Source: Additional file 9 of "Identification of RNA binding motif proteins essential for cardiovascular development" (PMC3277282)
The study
Rbm24 encodes a predicted RNA-binding protein and was earlier found expressed in the developing mouse heart. Zebrafish have two orthologs, rbm24a and rbm24b. The authors inject morpholino antisense oligonucleotides into 1-2 cell embryos to lower expression of each gene, and examine the heart and blood vessels as the embryos develop.

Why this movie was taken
It belongs to a series of live recordings of uninjected, rbm24a morpholino and rbm24b morpholino embryos at 48, 72 and 96 hours post fertilization (hpf). This one shows a single rbm24a morpholino embryo at 96 hpf, lateral view. The dose used in these experiments was 5 ng of translation-blocking morpholino. The image is greyscale transmitted light, one panel, with no fluorescent marker; dark patches are not a reporter signal. The file has 13 frames; the frame interval and scale are not given, and no clock or labels are printed.

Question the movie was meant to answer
What are the form and beating of the heart, and the state of blood circulation, in an embryo with reduced rbm24a at 96 hpf?

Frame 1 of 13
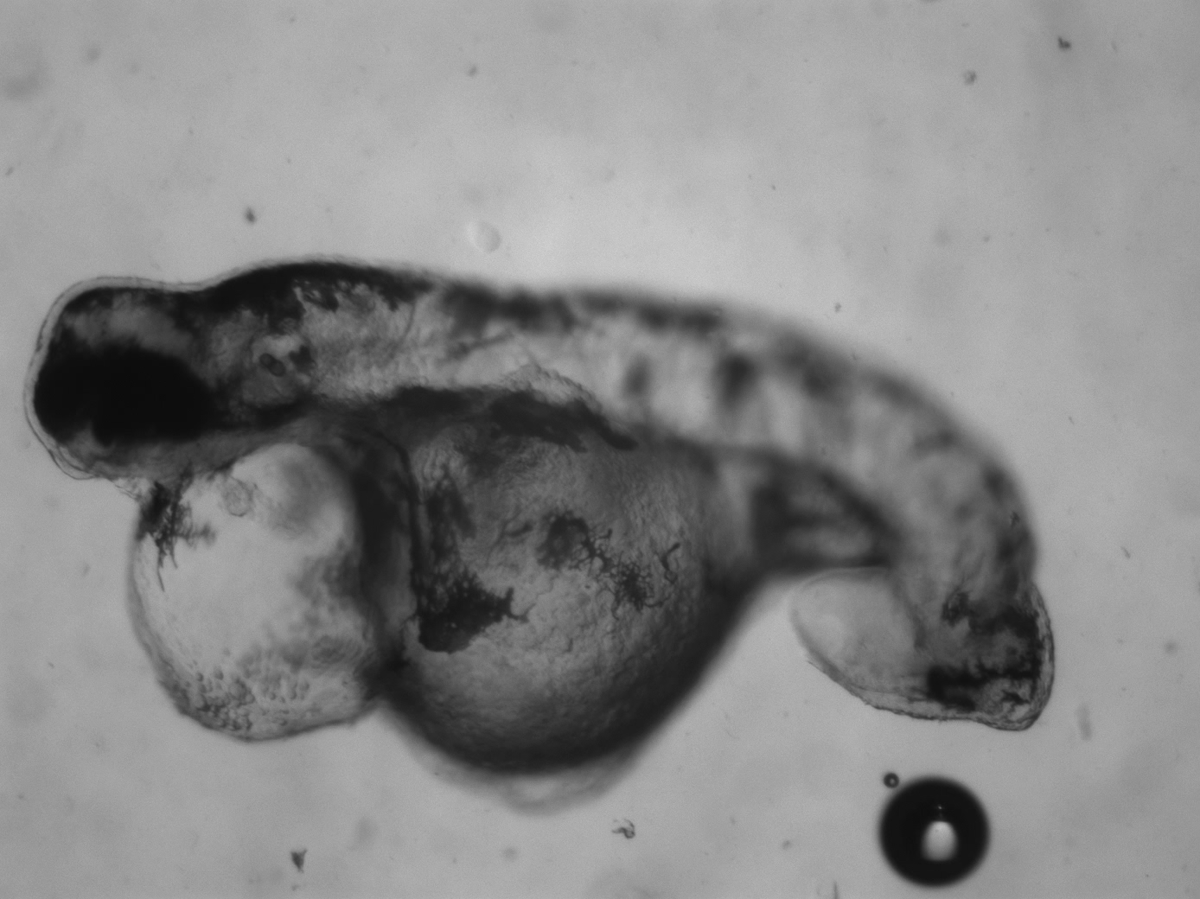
By 96 hpf, a zebrafish heart normally has a looped atrium and ventricle: the atrium collects blood returning over the yolk, and the ventricle drives it through the outflow tract to the gill arches, trunk and tail. Cardiomyocytes must assemble sarcomeres for that pump to work, and RNA-binding proteins such as Rbm24a could control the transcripts this needs. The movie asks whether the heart still forms, beats and moves blood when rbm24a is knocked down.

This embryo is already in severe fluid imbalance. The pericardial sac has swollen into a large, clear balloon beneath the head, and fluid has probably also collected in the blister beside the sharply bent tail. The yolk remains bulky, suggesting delayed use or growth. The head has nevertheless formed a pigmented eye and an ear with two otoliths, and branched melanocytes lie over the yolk and pericardium, so development has not stopped altogether.

No normal, compact two-chambered heart is evident; a small rounded body and a hazier mass at the top of the sac, under the head, may be cardiac tissue. Poor pumping could explain the edema, though leaky vessels, failed osmoregulation or morpholino toxicity could contribute. One still cannot show beating or flow.

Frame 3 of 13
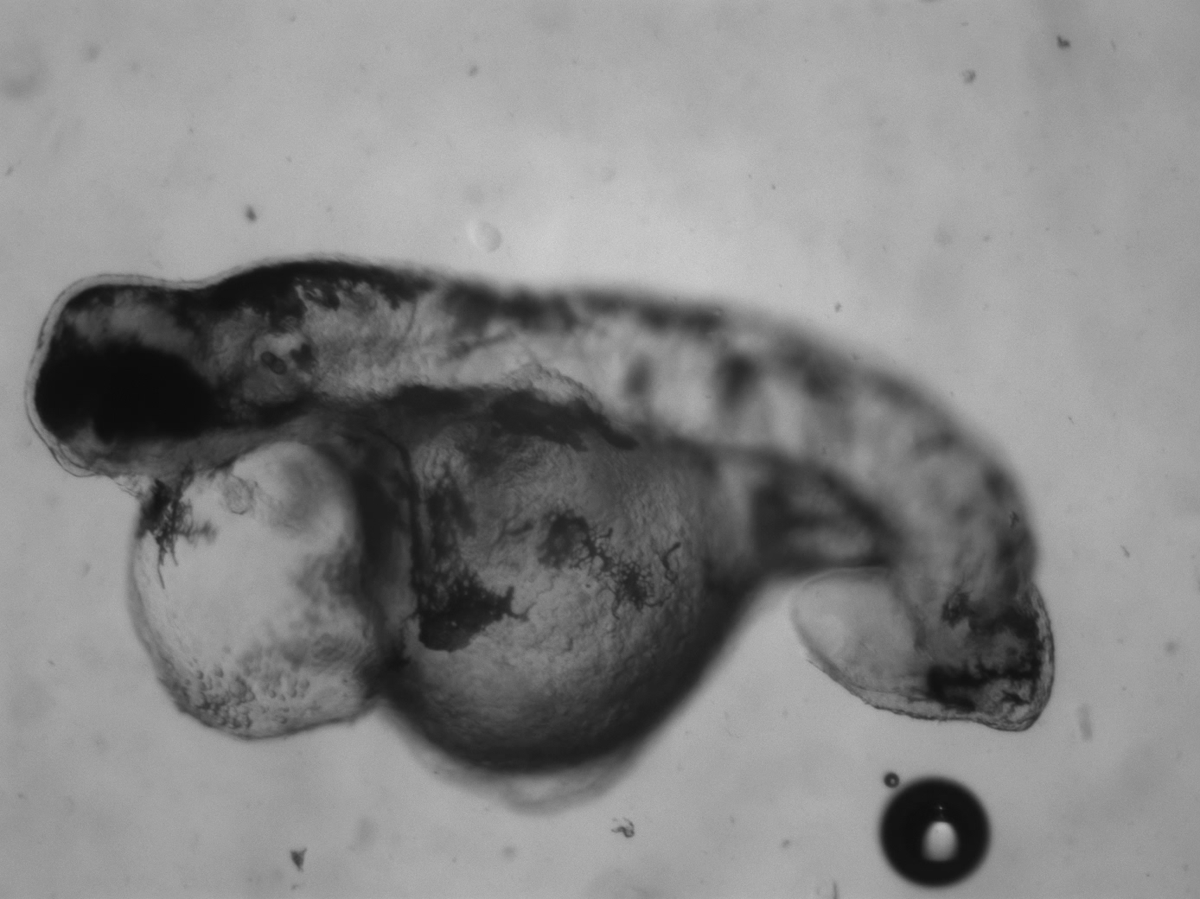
The heart is beating, weakly. Between frames 1 and 2 the small rounded body under the head rounds up and slides a little toward the yolk, by only about 2% of its own diameter, while the strand that joins it to the lower edge of the hazier mass shifts and darkens at its yolk end. At frame 3 both have returned almost exactly to their frame 1 form. The pigment cell, sac wall and floor beside them show no such out-and-back change, so neither focus nor the slow shift of the embryo explains it. Contracting cardiomyocytes are the likeliest cause, and they identify this narrow, straight band as the heart, running from the yolk side toward the head without an obvious loop. The blurred upper part of the hazy mass stays still and may not be heart at all.

The stroke is small: no chamber visibly empties and refills, and no stream of blood cells can be followed across the yolk or through the trunk, although thick, blurred tissue could hide slow flow or sparse cells. The sac and tail blister keep their size, as expected of fluid that builds up over hours. A heart that contracts but barely pumps is a plausible cause of the edema.

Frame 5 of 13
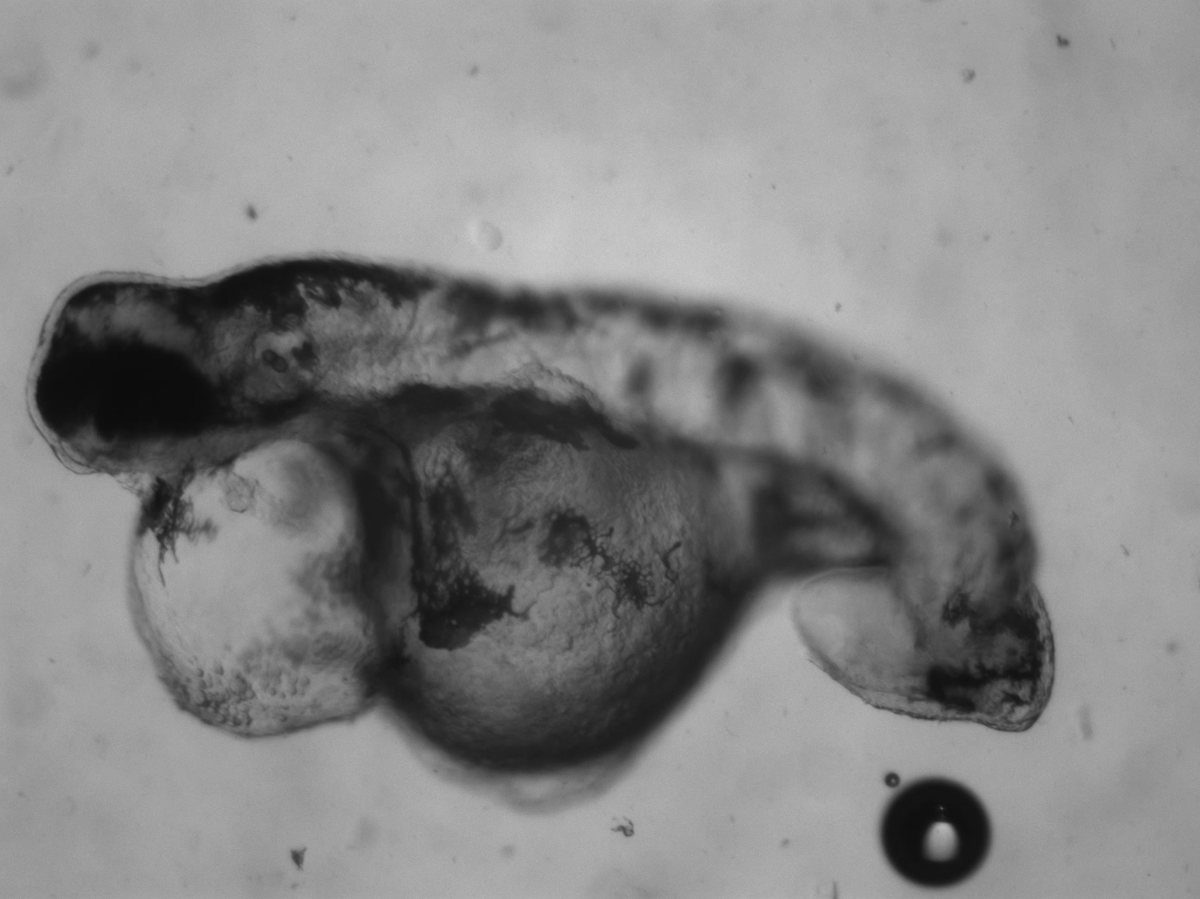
The weak beat repeats. At frame 4 the rounded body is again rounder and nearer the yolk, with the strand darker at its yolk end, and at frame 5 both return to the form they had at frame 3. The two parts move in the same frames as one band, which fits excitation that reaches the whole linear heart, so cardiomyocytes in this morphant still fire and shorten in an orderly way. The frame interval is unknown and each state recurs on every second frame, so the rate cannot be read.

The head, sac and front of the yolk also rise together, slowly and in one direction, while the rear trunk and tail hardly lift. The embryo is therefore pivoting gently, probably as it settles; a heartbeat would push the sac back and forth. The heart rides on this drift, but its alternation is separate from it.

The rounded body keeps nearly the same diameter through the stroke, so little volume can be displaced. No blood cells can be seen advancing over the yolk or along the trunk. That fits contraction too feeble to drive circulation, but does not separate weak muscle from a heart stretched thin by the swollen sac.

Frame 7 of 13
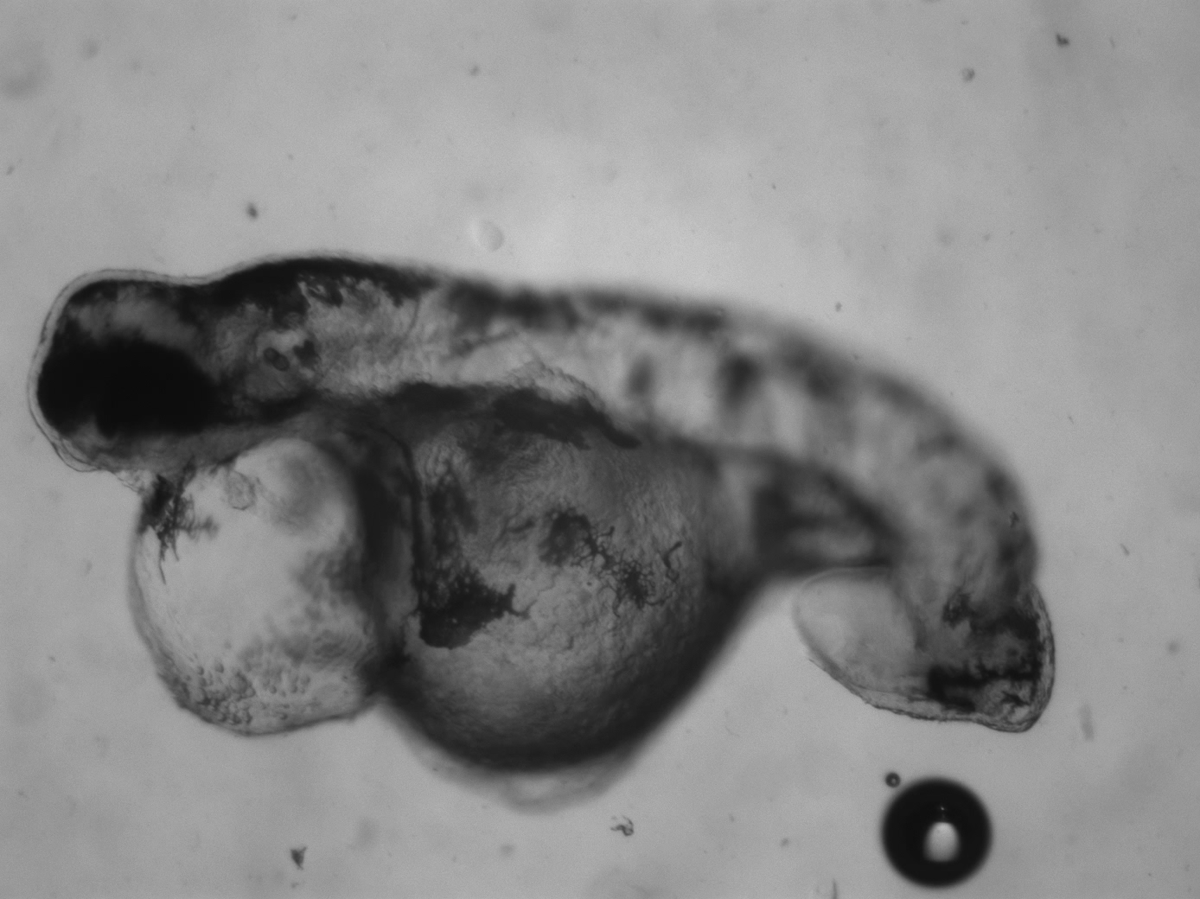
The heart keeps its small, regular alternation: the rounded body and the strand shift together at frame 6 and come back at frame 7, while the sac wall and pigment cell show only the slow drift. The rounded body still changes shape more than size, so the contraction rearranges the wall without visibly expelling a volume of blood. The repeatability argues against passive swaying in the pericardial fluid and for paced muscle.

Granular cells along the floor of the pericardial sac hold their pattern. They could be cells of the stretched wall or stranded blood cells, but they are not being carried by a current, and no flow appears over the yolk or in the trunk. A beating but ineffective pump would leave both still.

Zebrafish embryos of this age can survive for days without circulation because oxygen reaches the tissues by passive diffusion (PMC7969590). That could explain how the eye and ear formed despite poor pumping, so their presence does not argue against heart failure.

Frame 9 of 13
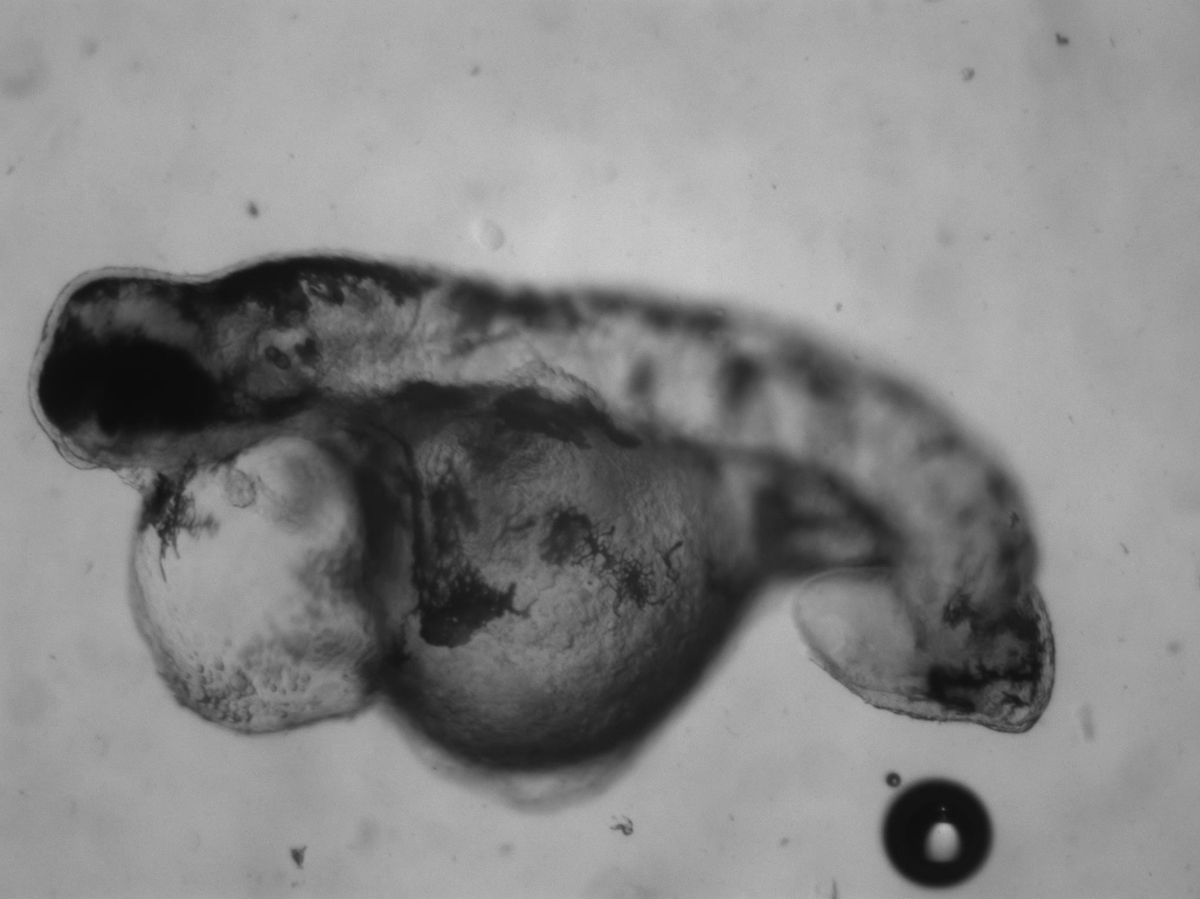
The heart beats on. The rounded body and strand take up the yolk-ward state at frame 8 and return at frame 9, as in the earlier alternation. The excursion is now somewhat smaller, by roughly a quarter in the rounded body. Either the contraction has weakened slightly, or the beat has slipped a little relative to the camera, so that the frames no longer catch its extremes. The shading change in the lower edge of the hazy mass is part of this stroke, since tissue around it does not change. No chamber empties, and no blood cells can be followed over the yolk or in the trunk.

Zebrafish *silent heart* mutants, which lack cardiac troponin T, have no cardiac contraction at all (PMC7969590). This heart still contracts, so its sarcomeres have not failed completely. Rbm24 is reported to be required for sarcomere assembly and heart contractility in zebrafish (PMC5359592), so partly assembled sarcomeres could explain the weak stroke, but that is a guess here. Stretching of the heart across the swollen sac could also limit it, and transmitted light cannot separate the two.

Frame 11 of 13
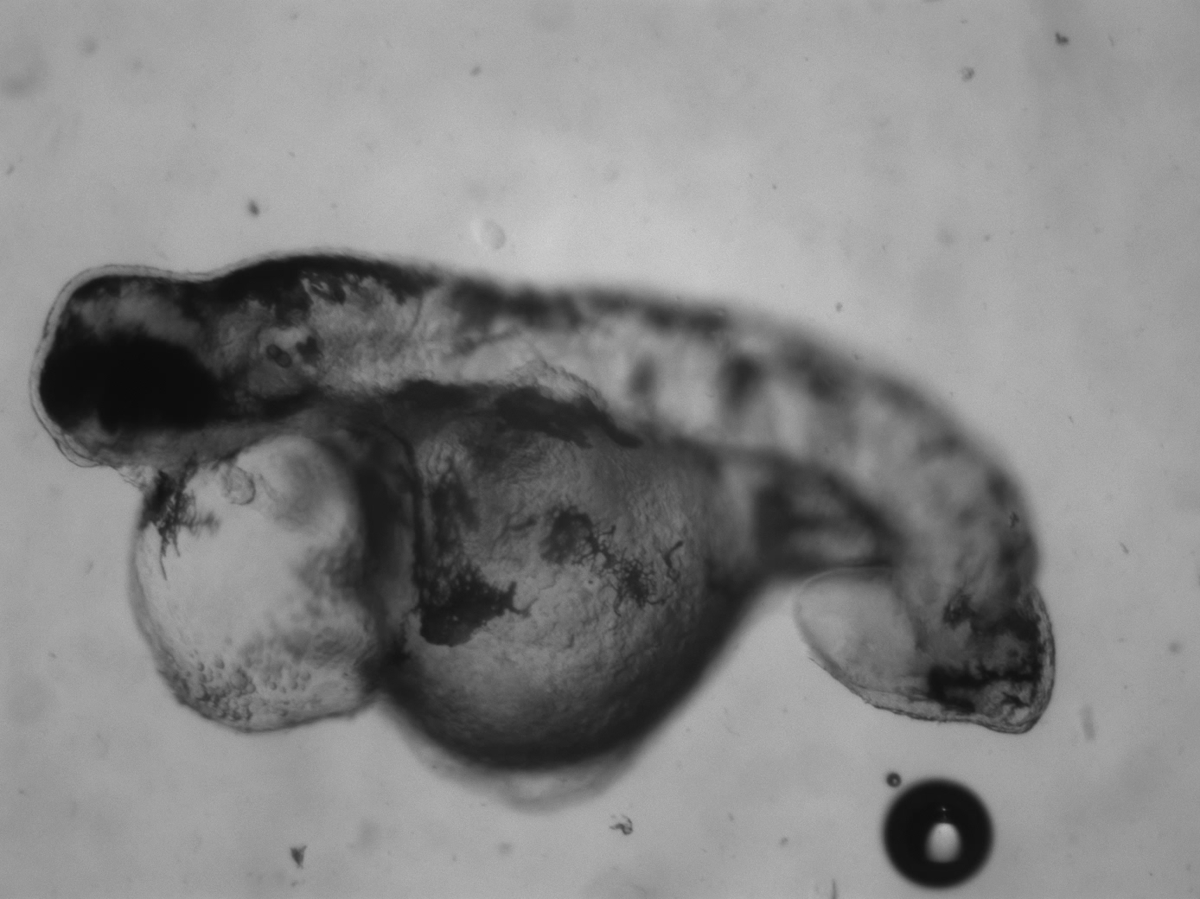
The heart's alternation changes at frame 11. Frame 10 shows the usual yolk-ward state, matching frame 8. At frame 11 the rounded body does not simply return to its frame 9 form: it becomes more oval and moves farther toward the head and front of the sac than in any earlier frame, while the pigment cell beside it and the sac wall stay almost still. The strand, by contrast, returns to nearly its usual form.

Two readings fit. The beat may be slightly irregular, with a stronger or differently timed movement at the head end of the heart, or a steady beat may have drifted against the camera until a new phase was caught. With the frame interval unknown, neither can be excluded. Either way the cardiomyocytes remain excitable and can shorten, so a fully silent heart is ruled out.

Even this largest excursion is a few percent of the rounded body's diameter. Neither part clearly empties, and no blood cells can be followed over the yolk or in the trunk: the heart contracts but does not visibly circulate blood.

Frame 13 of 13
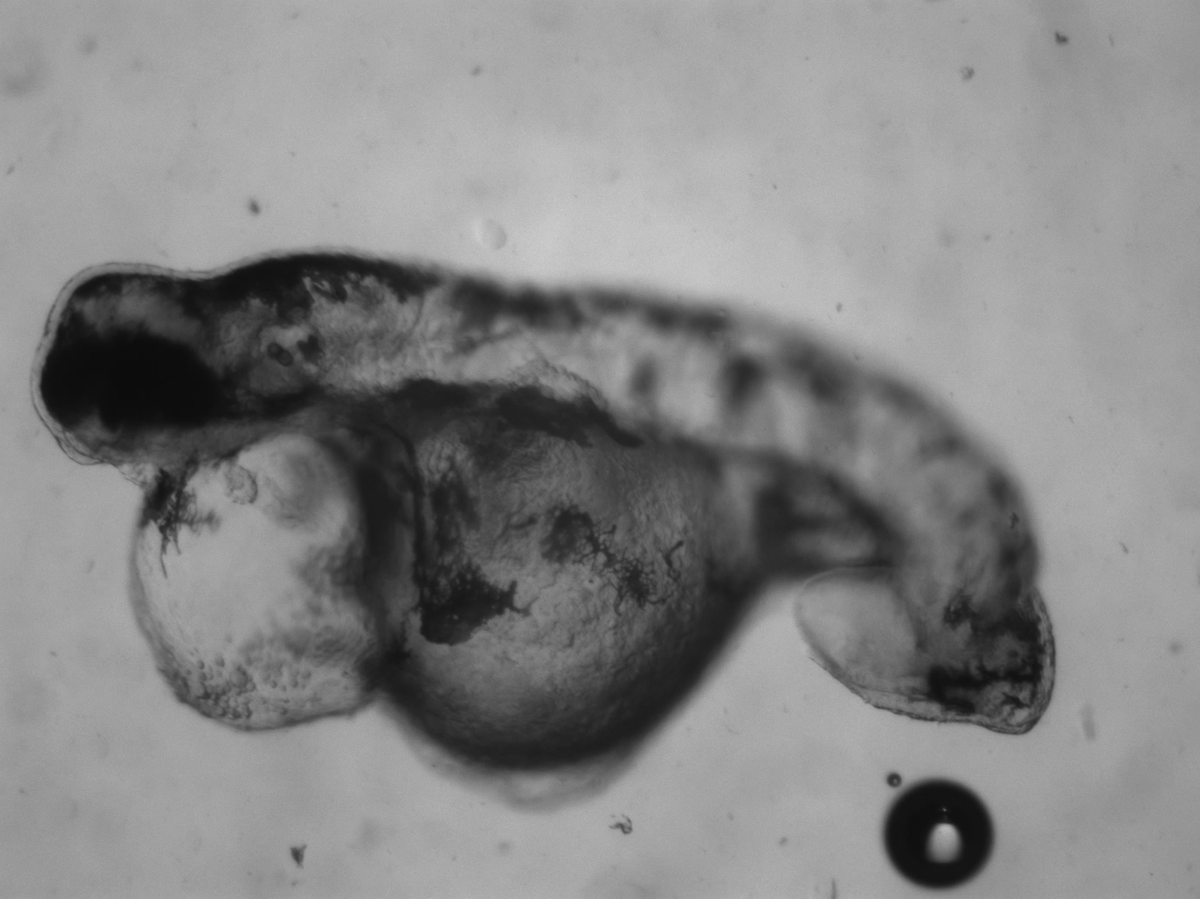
The heart is still beating weakly, and its pattern is less uniform than at the start. The rounded body, oval at frame 11, becomes rounder and moves back toward the strand at frame 12, close to its frame 10 form. At frame 13 it turns oval again, but now both it and the strand take a form that matches no earlier frame well, while the nearby pigment cell and sac wall show only the slow drift. Early on, each state recurred faithfully on every second frame; that no longer holds. The rhythm may have become irregular, or the frames may have drifted to another phase of the beat, and a rate cannot be given.

Cardiomyocytes therefore remain excitable and contract along the whole linear band, but neither part visibly fills and empties. No blood cells can be followed over the yolk or in the trunk, and the edema is unchanged. The embryo fits a malformed, apparently unlooped heart that beats feebly with little or no effective circulation. Reduced Rbm24a may act on contractile muscle, but this single embryo cannot distinguish that from valve or vessel defects, secondary stretching or morpholino toxicity.

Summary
In a normal 96 hpf zebrafish, a looped atrium and ventricle drive blood through the gill arches, trunk and tail. Cardiomyocytes need ordered sarcomeres to do this, and Rbm24 is reported to be required for their assembly in zebrafish (PMC5359592). From frame 1 this morphant has an enormously swollen pericardial sac, a bulky yolk, a sharply bent tail and a fluid-filled tail blister. The eye, otoliths and melanocytes have nevertheless formed. The heart is a narrow, straight band beneath the head: a small rounded body joined by a strand to the lower edge of a hazy mass.

This band beats weakly throughout. In frames 1–10 the rounded body and strand alternate together between two states on successive frames, while the tissue around them does not. The excursion is smaller in frames 7–10, and frames 11 and 13 break the simple alternation. The head, sac and front of the yolk rise slowly in one direction, which suits settling rather than a heartbeat. No moving blood cells appear, and the edema does not visibly change. Real elapsed time is unknown.

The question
The movie answers most of it. Form: every frame shows massive pericardial edema and a thin heart without an obvious loop; separate atrium and ventricle cannot be told apart with confidence, and haze could hide part of them. Beating: the heart contracts from the first frames on, but shallowly, with shifts of only a few percent of the rounded body's diameter and no visible emptying. Frames 1–10 look regular; frames 11–13 could be irregular beats or a steady beat sampled at a new phase, so rhythm and rate stay open. Circulation: no blood cells can be followed over the yolk or in the trunk. In the study's uninjected 96 hpf movie the same comparison of successive frames picks out flow in the gill region and trunk vessels, so circulation here is probably absent or severely reduced, although this trunk is blurred and slow or sparse cells could be missed. One embryo cannot show that reduced rbm24a is the specific cause.

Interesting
The trunk is curved and the tail bent and blistered. Rbm24a might also be needed in skeletal muscle or axial tissue, though edema or toxicity could deform the tail. Confidence is low. Myosin and notochord staining, rescue with morpholino-resistant rbm24a mRNA, and a genetic mutant would test this.

The rounded body and strand move in the same frames. The body could be a collapsed ventricle and the strand a stretched atrium, still electrically coupled. Confidence is high that the band contracts and low to moderate on which part is which chamber. Chamber-specific myosin staining would name them, and fast imaging of a *myl7* reporter with a calcium sensor would show whether excitation is normal and shortening is what fails, and whether the rhythm is irregular.

Granular cells on the pericardial floor hold their pattern. They could be stretched wall cells or blood cells that leaked out, which would implicate vessel or heart-wall integrity. That they are stationary is fairly certain; their identity is not. *gata1* and *kdrl* reporters would identify blood and vessels, and injected fluorescent dextran would reveal leakage.

